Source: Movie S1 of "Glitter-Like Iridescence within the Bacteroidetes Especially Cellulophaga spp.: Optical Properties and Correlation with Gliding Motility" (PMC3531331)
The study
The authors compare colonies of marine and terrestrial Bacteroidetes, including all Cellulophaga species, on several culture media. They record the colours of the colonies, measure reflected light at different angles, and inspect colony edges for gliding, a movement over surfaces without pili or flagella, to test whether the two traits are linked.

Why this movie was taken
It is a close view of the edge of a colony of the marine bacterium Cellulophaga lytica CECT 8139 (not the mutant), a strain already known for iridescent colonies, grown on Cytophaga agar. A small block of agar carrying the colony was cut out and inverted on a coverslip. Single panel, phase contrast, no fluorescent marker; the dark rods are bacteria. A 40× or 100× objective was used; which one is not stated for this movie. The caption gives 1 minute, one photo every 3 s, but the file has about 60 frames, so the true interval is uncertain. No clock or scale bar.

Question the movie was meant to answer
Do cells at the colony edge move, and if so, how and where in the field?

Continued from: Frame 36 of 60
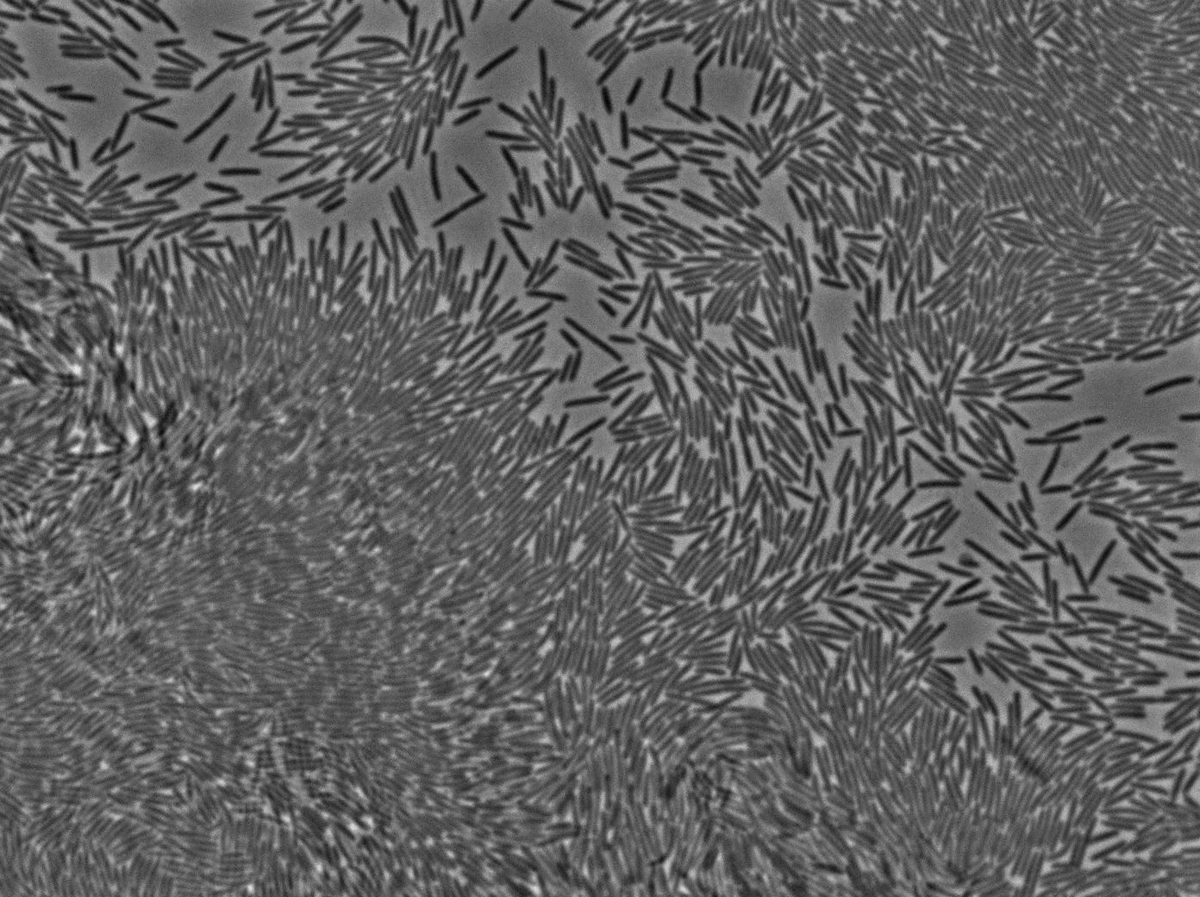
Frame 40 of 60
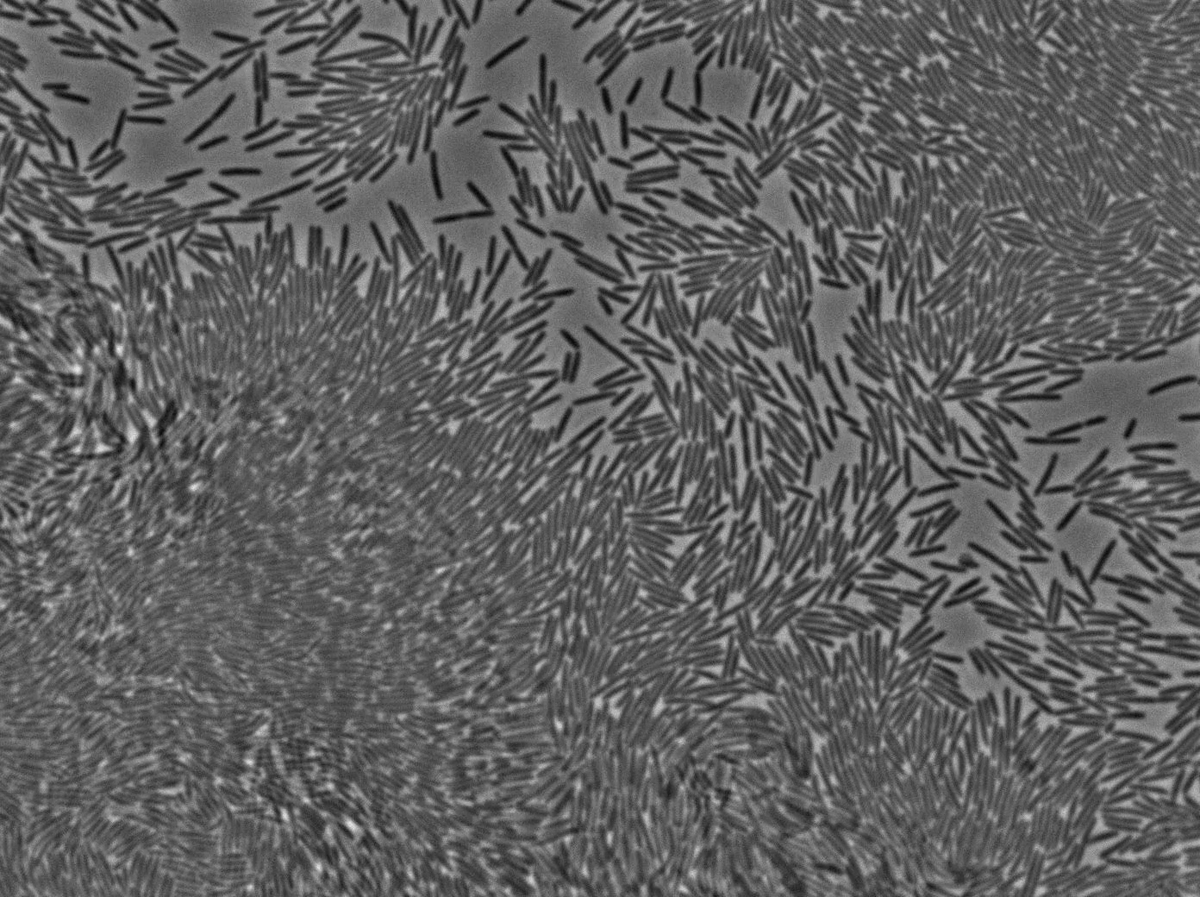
Gliding continues to break and remake small groups in the monolayer while the fringe's outline stays nearly fixed. To the right of the central pocket, the triangle of rods opens: the crosswise rod closing its base swings toward the slant of its neighbours, and a clearing widens just below. Rods there probably slide apart lengthwise and turn where they touch. Farther down, crosswise rods gather into a compact lens-shaped raft, so spreading and packing occur side by side. Within the central pocket, two rods that met at an angle now lie parallel.

At the junction with the packed domain, the rod that stood out is no longer distinct, but the crosswise fan persists, so these two alignments remain unresolved. In the channel, the long rod of the V swings almost horizontal, continuing its turn. Beyond the pockets, the dense stream still creeps along its rods' axes past the motionless belt, so neighbouring parts of one monolayer differ sharply in motion. The upper pocket's isolated rods remain fixed.

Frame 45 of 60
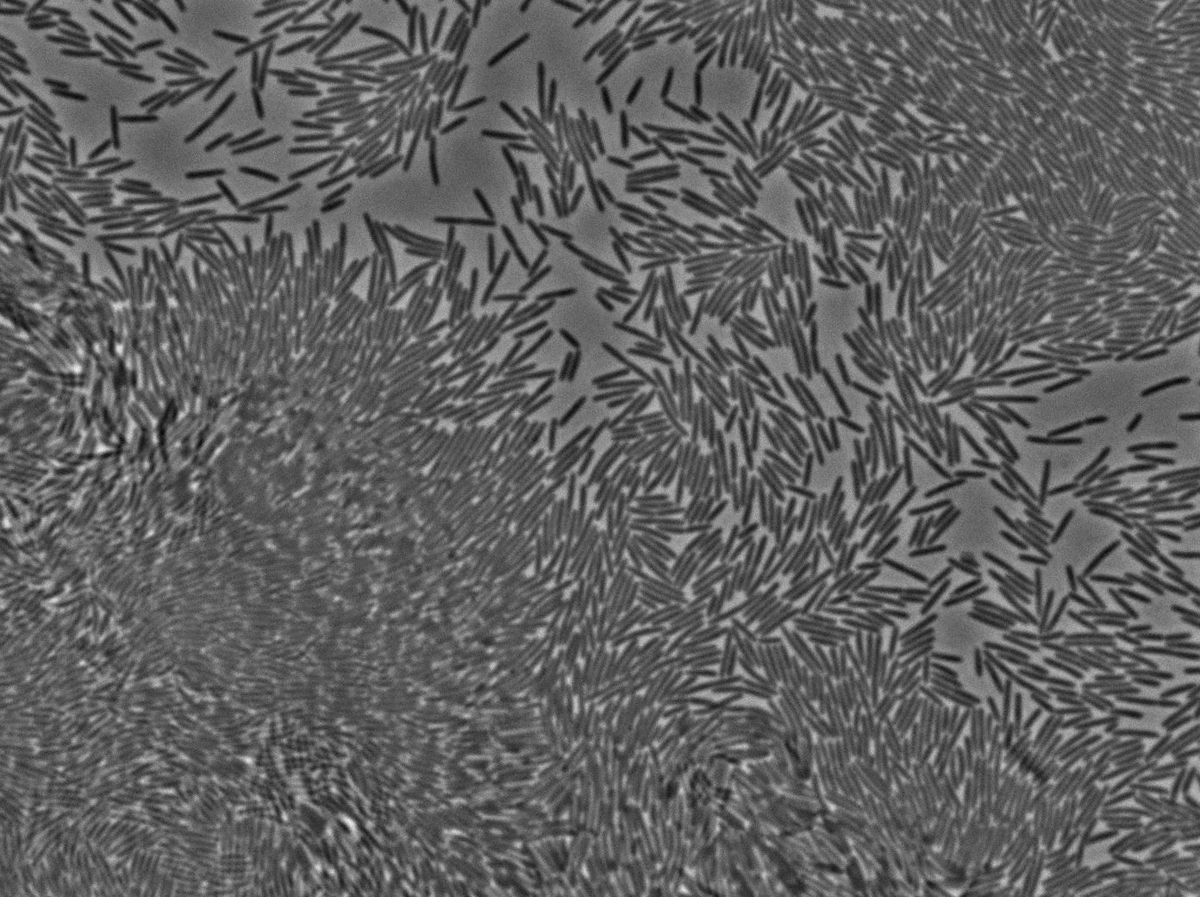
Rods that stood forward from the packed front now change direction instead of crossing the channel. A few nearly upright rods beside the channel's V tip over from about frame 42 and settle as a crosswise bundle, while most of the palisade keeps its place. Cells probably tip when one end stays attached or is caught by a neighbour while gliding force or a push turns the rest. This again redistributes cells at the front without extending it. The long rod of the V stays crosswise, while the curved rod standing apart between it and the fan-shaped raft slides lengthwise by about a third of its length, back toward that raft. A cell that has come out into open agar can therefore return.

Elsewhere, contacts keep changing. Below and to the right of the central pocket, crosswise rods spread into a fan, and near the right-hand pocket a compact trio splays. In the far-left pocket, one rod swings upright against a crosswise neighbour. The crosswise fan at the packed junction persists, and the upper pocket's isolated rods still hardly move.

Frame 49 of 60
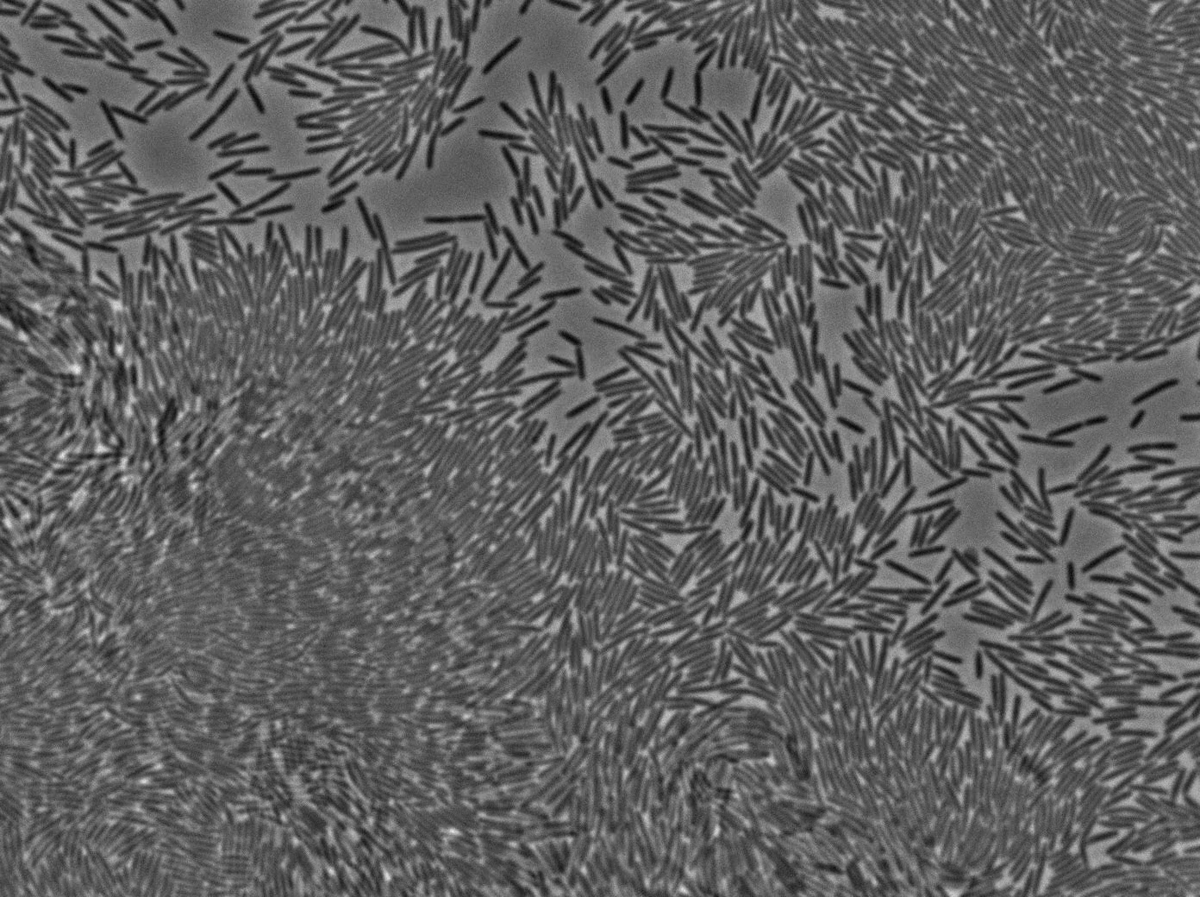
Contact between rods is easily broken: in the central pocket, the pair that had come to lie side by side at frame 40 now peels apart. They begin separating around frame 47, and by frame 49 one lies nearly crosswise while the other stays close to upright. With open agar around them, crowding is an unlikely cause; probably one cell is gripped at one end while gliding force swings the rest.

Just to the right, oblique rods slide into a longer, nearly end-to-end file, so gliding builds alignment as well as breaking it. At the packed junction, the crosswise stack splays further around a triangular clearing that was already open, while the larger clearing in the right-central monolayer keeps growing, by about a tenth in this interval. Cells of conflicting alignment probably slide apart at such places.

Along the channel, one rod slides well forward of the palisade and the crosswise bundle straightens into a parallel pair, but the front still gains no ground. The upper pocket's isolated rods keep their places, which again rules out drift.

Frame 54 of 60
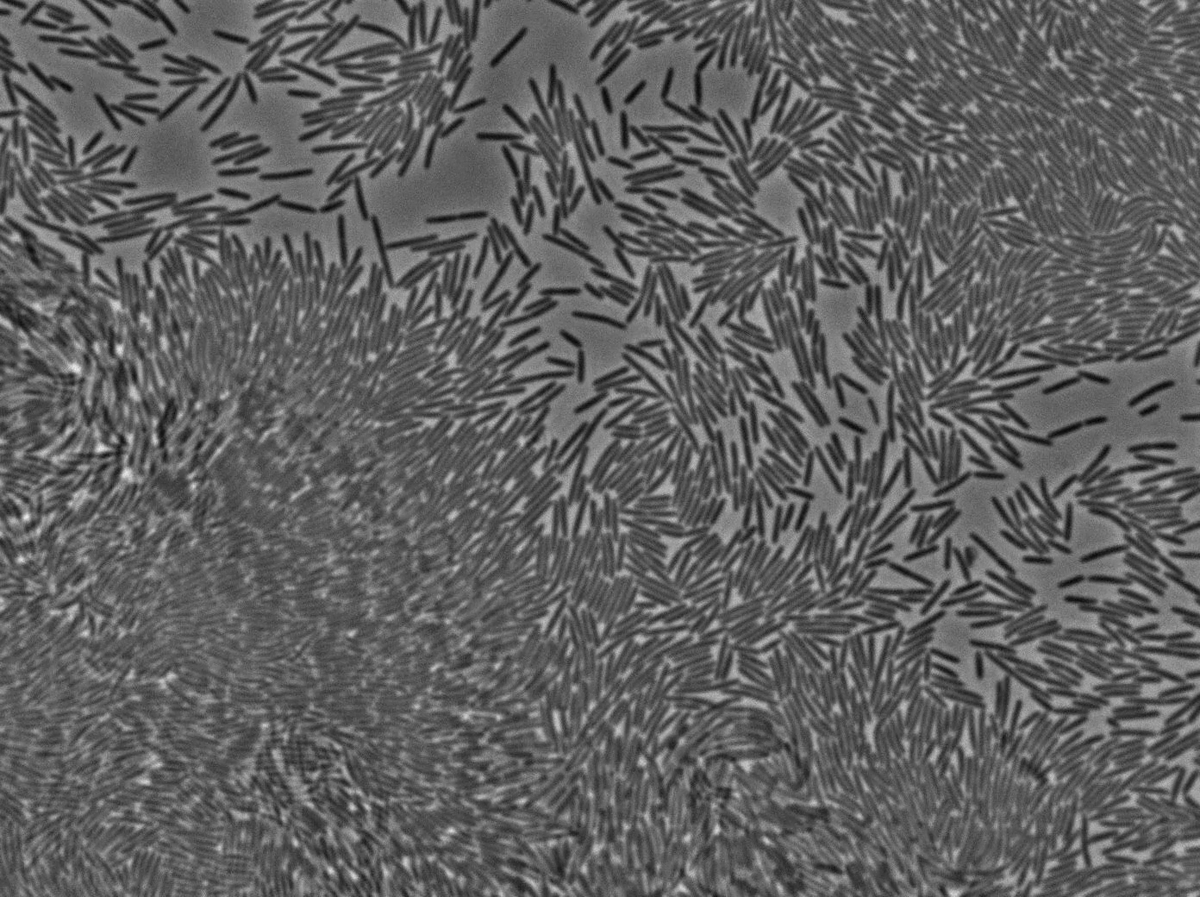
Rods at the packed front keep probing the channel singly. The rod that had slid ahead of the palisade moves forward by more than half its length, reaching the ends of rods bordering the opposite raft, with another rod trailing almost end to end, while the palisade itself barely advances. It keeps roughly the same heading throughout, as expected for gliding along the cell axis; whether the trailing rod pushes it or merely follows cannot be told.

In the central pocket, the separated pair does not rejoin: the nearly crosswise rod stays against the upright one's flank from frame 50, so contact alone does not force alignment. The notch below reopens as rods draw toward its sides. At the packed junction, a few upright rods gather squarely against the crosswise stack, so this conflict of alignment persists although its members shift. In the far-left pocket, a small parallel stack now stands more clearly apart from its neighbours. The upper pocket's isolated rods keep their places, but one of them, steady for most of the movie, pivots by about 10°, so immobility there is not absolute.

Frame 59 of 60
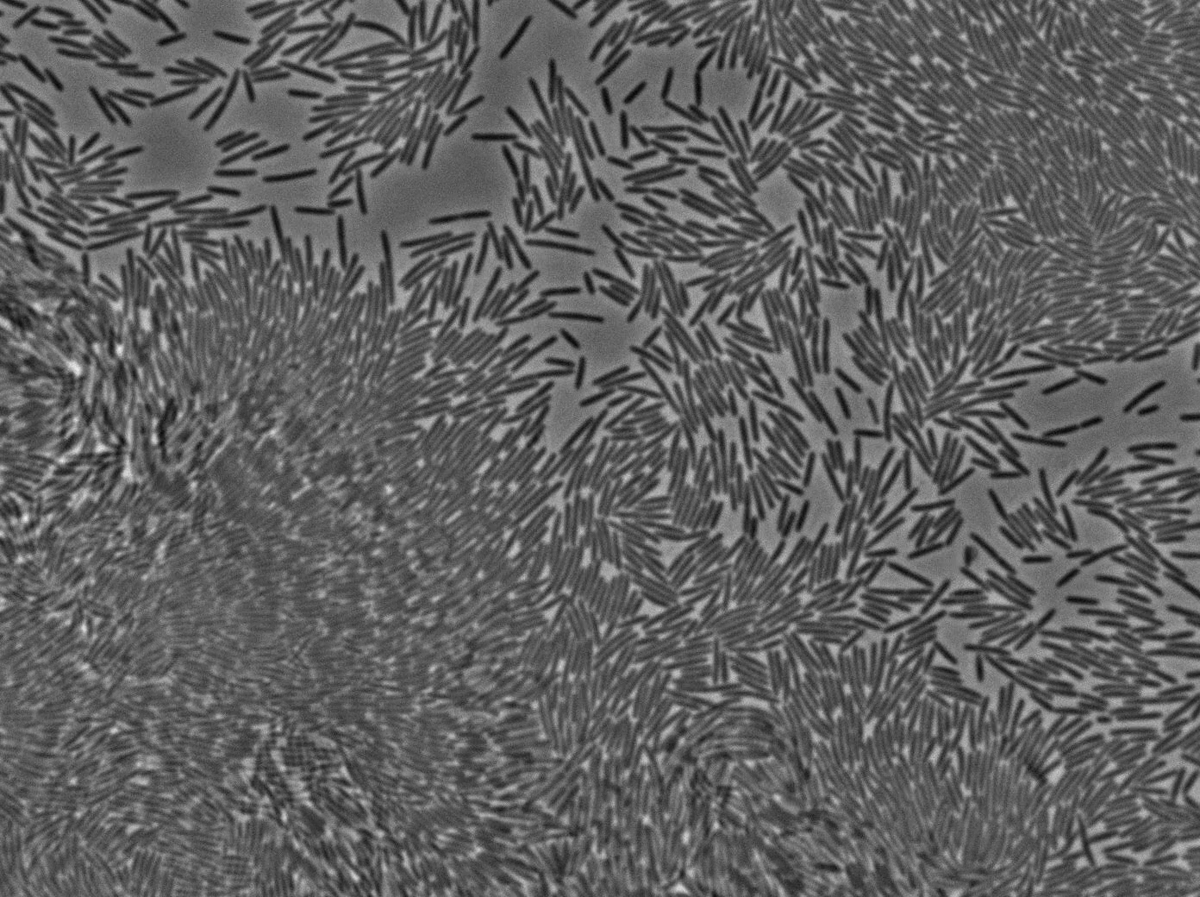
Rods that probe the channel do not hold their ground. The leading rod now lies against the opposite raft's edge, while the one trailing it has drawn back toward the palisade. Their separation argues against continued pushing from behind and fits independent gliding with reversal, though a tug from neighbours is possible. Another rod leans out of the palisade farther along, yet the front as a whole still barely advances.

In the central pocket, a crosswise rod slides lengthwise by roughly half its length, and the notch below stays open. At the packed junction, the upright rods no longer stand squarely against the crosswise stack, which spreads into a wider fan as a small gap opens below. The far-left stack loosens into staggered rods.

The upper pocket's small group keeps its places, as does the packed belt beside it, while the dense stream beyond has by now crept about two cell lengths at its fastest. Over the movie, then, cells at this edge do move, by short lengthwise slides and pivots around the pockets and by slow common streaming in crowded monolayer, and this mixes cells far more than it advances the packed front.

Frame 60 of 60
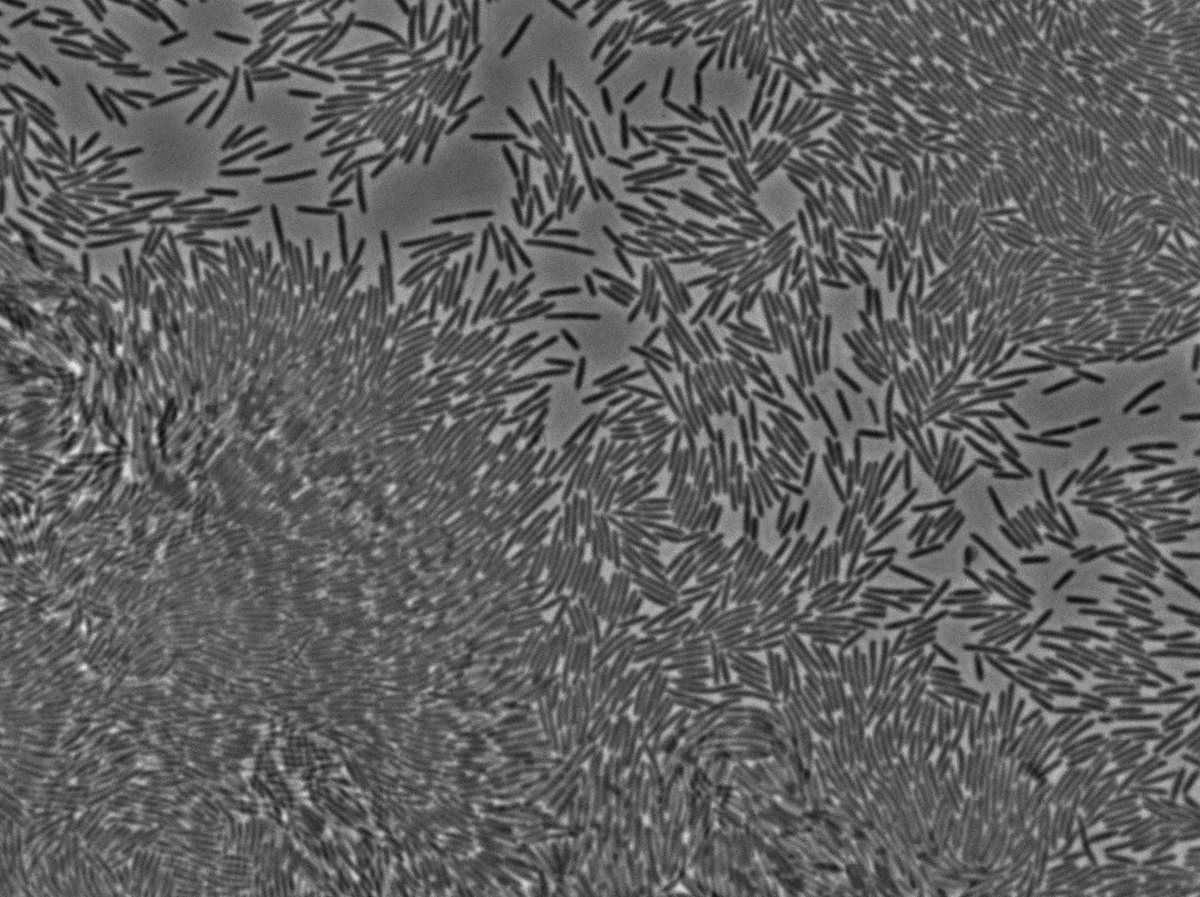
The cells hold almost the same arrangement across this last interval, so gliding at this edge proceeds in steps much shorter than a cell length per frame. The crosswise rod in the central pocket barely shifts, the fan at the packed junction and the small gap below it persist, and the leading rod stays against the opposite raft. Just behind it, a palisade rod seems to edge forward, but one frame cannot confirm a new advance.

*Flavobacterium johnsoniae* on glass glides at about 1.7 µm per second [PMC8986121], enough to cover around a cell length in the nominal 3 s. In the study's second movie, of the same strain at the colony's extreme edge, cells move roughly ten times farther per frame than here, and still about three times faster if these frames were only 1 s apart. These cells therefore probably move slowly or intermittently because of neighbours, agar or adhesion at this site, not because the strain is slow, although the uncertain interval and missing scale prevent a speed in micrometres. Regrouping seen earlier, beside rods that stayed fixed, remains the evidence for independent movement. Its benefit to colony spreading would need longer observation.

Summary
*Cellulophaga lytica* cells at this colony edge glide singly, in small short-lived groups and in slow streams, which mixes the fringe without advancing the packed front. In related Bacteroidetes, envelope motors carry surface adhesins that pull each rod along its long axis. This movie shows the resulting motion, not the machinery. By frame 6 (15 s at the nominal 3 s interval, 5 s if the 60 frames span the captioned minute), rods re-sort beside neighbours that stay still. At frame 11 a small raft pushes into the channel, but by frame 16 it has drawn back. From then on rods form and break Vs, fans and parallel trios, and gaps open and close. From about frame 33 a long rod that had been still swings crosswise in the channel, and at frames 34–45 a few rods leave the front and tip over. The channel beside the front widens from about frame 28, is about a third larger by frame 42 and remains about a quarter larger at the end. At frames 54–59 a leading rod crosses toward the opposite raft while its follower retreats. Throughout, a dense band of monolayer beyond the pockets creeps along its rods' axes, by about two cell lengths at its fastest, past a belt that does not move.

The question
Yes, cells at the edge move, mainly by short lengthwise slides and by pivots. About three quarters of the detectable motion lies within 30° of the cells' long axis, where random motion would give one third. Movement is clearest in the loose monolayer, around most cell-free pockets, along the packed front and in the dense stream. In the stacked interior single cells cannot be followed, but its texture slides as a sheet by most of a cell length. Fixed rods in and beside the upper pocket rule out drift of the whole block. The movie answers whether and where clearly, but how only partly: the motion fits gliding, yet pushing by neighbours is not excluded and no non-motile control is shown. Speed in micrometres cannot be measured without a scale and a certain interval. In the study's second movie, of the same strain at the colony's extreme edge, cells move about ten times farther per frame, so motion here is probably restrained by the site. The colony's outermost boundary is not obviously in view, so spreading itself is not tested.

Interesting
First, the isolated rods in the upper pocket keep their places from frame 1 to 60, and so do the touching rafts and the packed belt beside them, while cells a few lengths away stream. A cause shared by the area, such as stronger adhesion, drier agar or contact with the coverslip, is more likely than scattered dead cells. One pocket rod pivots by about 20° late on, so immobility there is not absolute. The belt is certain, its cause unknown. Membrane-potential and viability dyes during tracking, and rewetting the agar, would test this.

Second, a crosswise fan at the packed junction is present from the first frame to the end while its members shift. It may be an orientational defect, as in other layers of aligned rods, where colliding alignments trap cells. I am moderately sure of its persistence. Mapping orientation and velocity, in wild type and a non-gliding mutant, would test whether gliding maintains it.

Third, crosshatched patches in the stacked zone stay almost in place throughout, suggesting layers crossing at an angle, while the sheet next to them slides. Iridescence in *C. lytica* comes from ordered, hexagonal packing of cells [PMC4730217], so crossed layers could alter colony colour locally. This is speculative, and optical overlap could exaggerate the crossing. Confocal imaging or electron microscopy, paired with local reflectance, would test it.

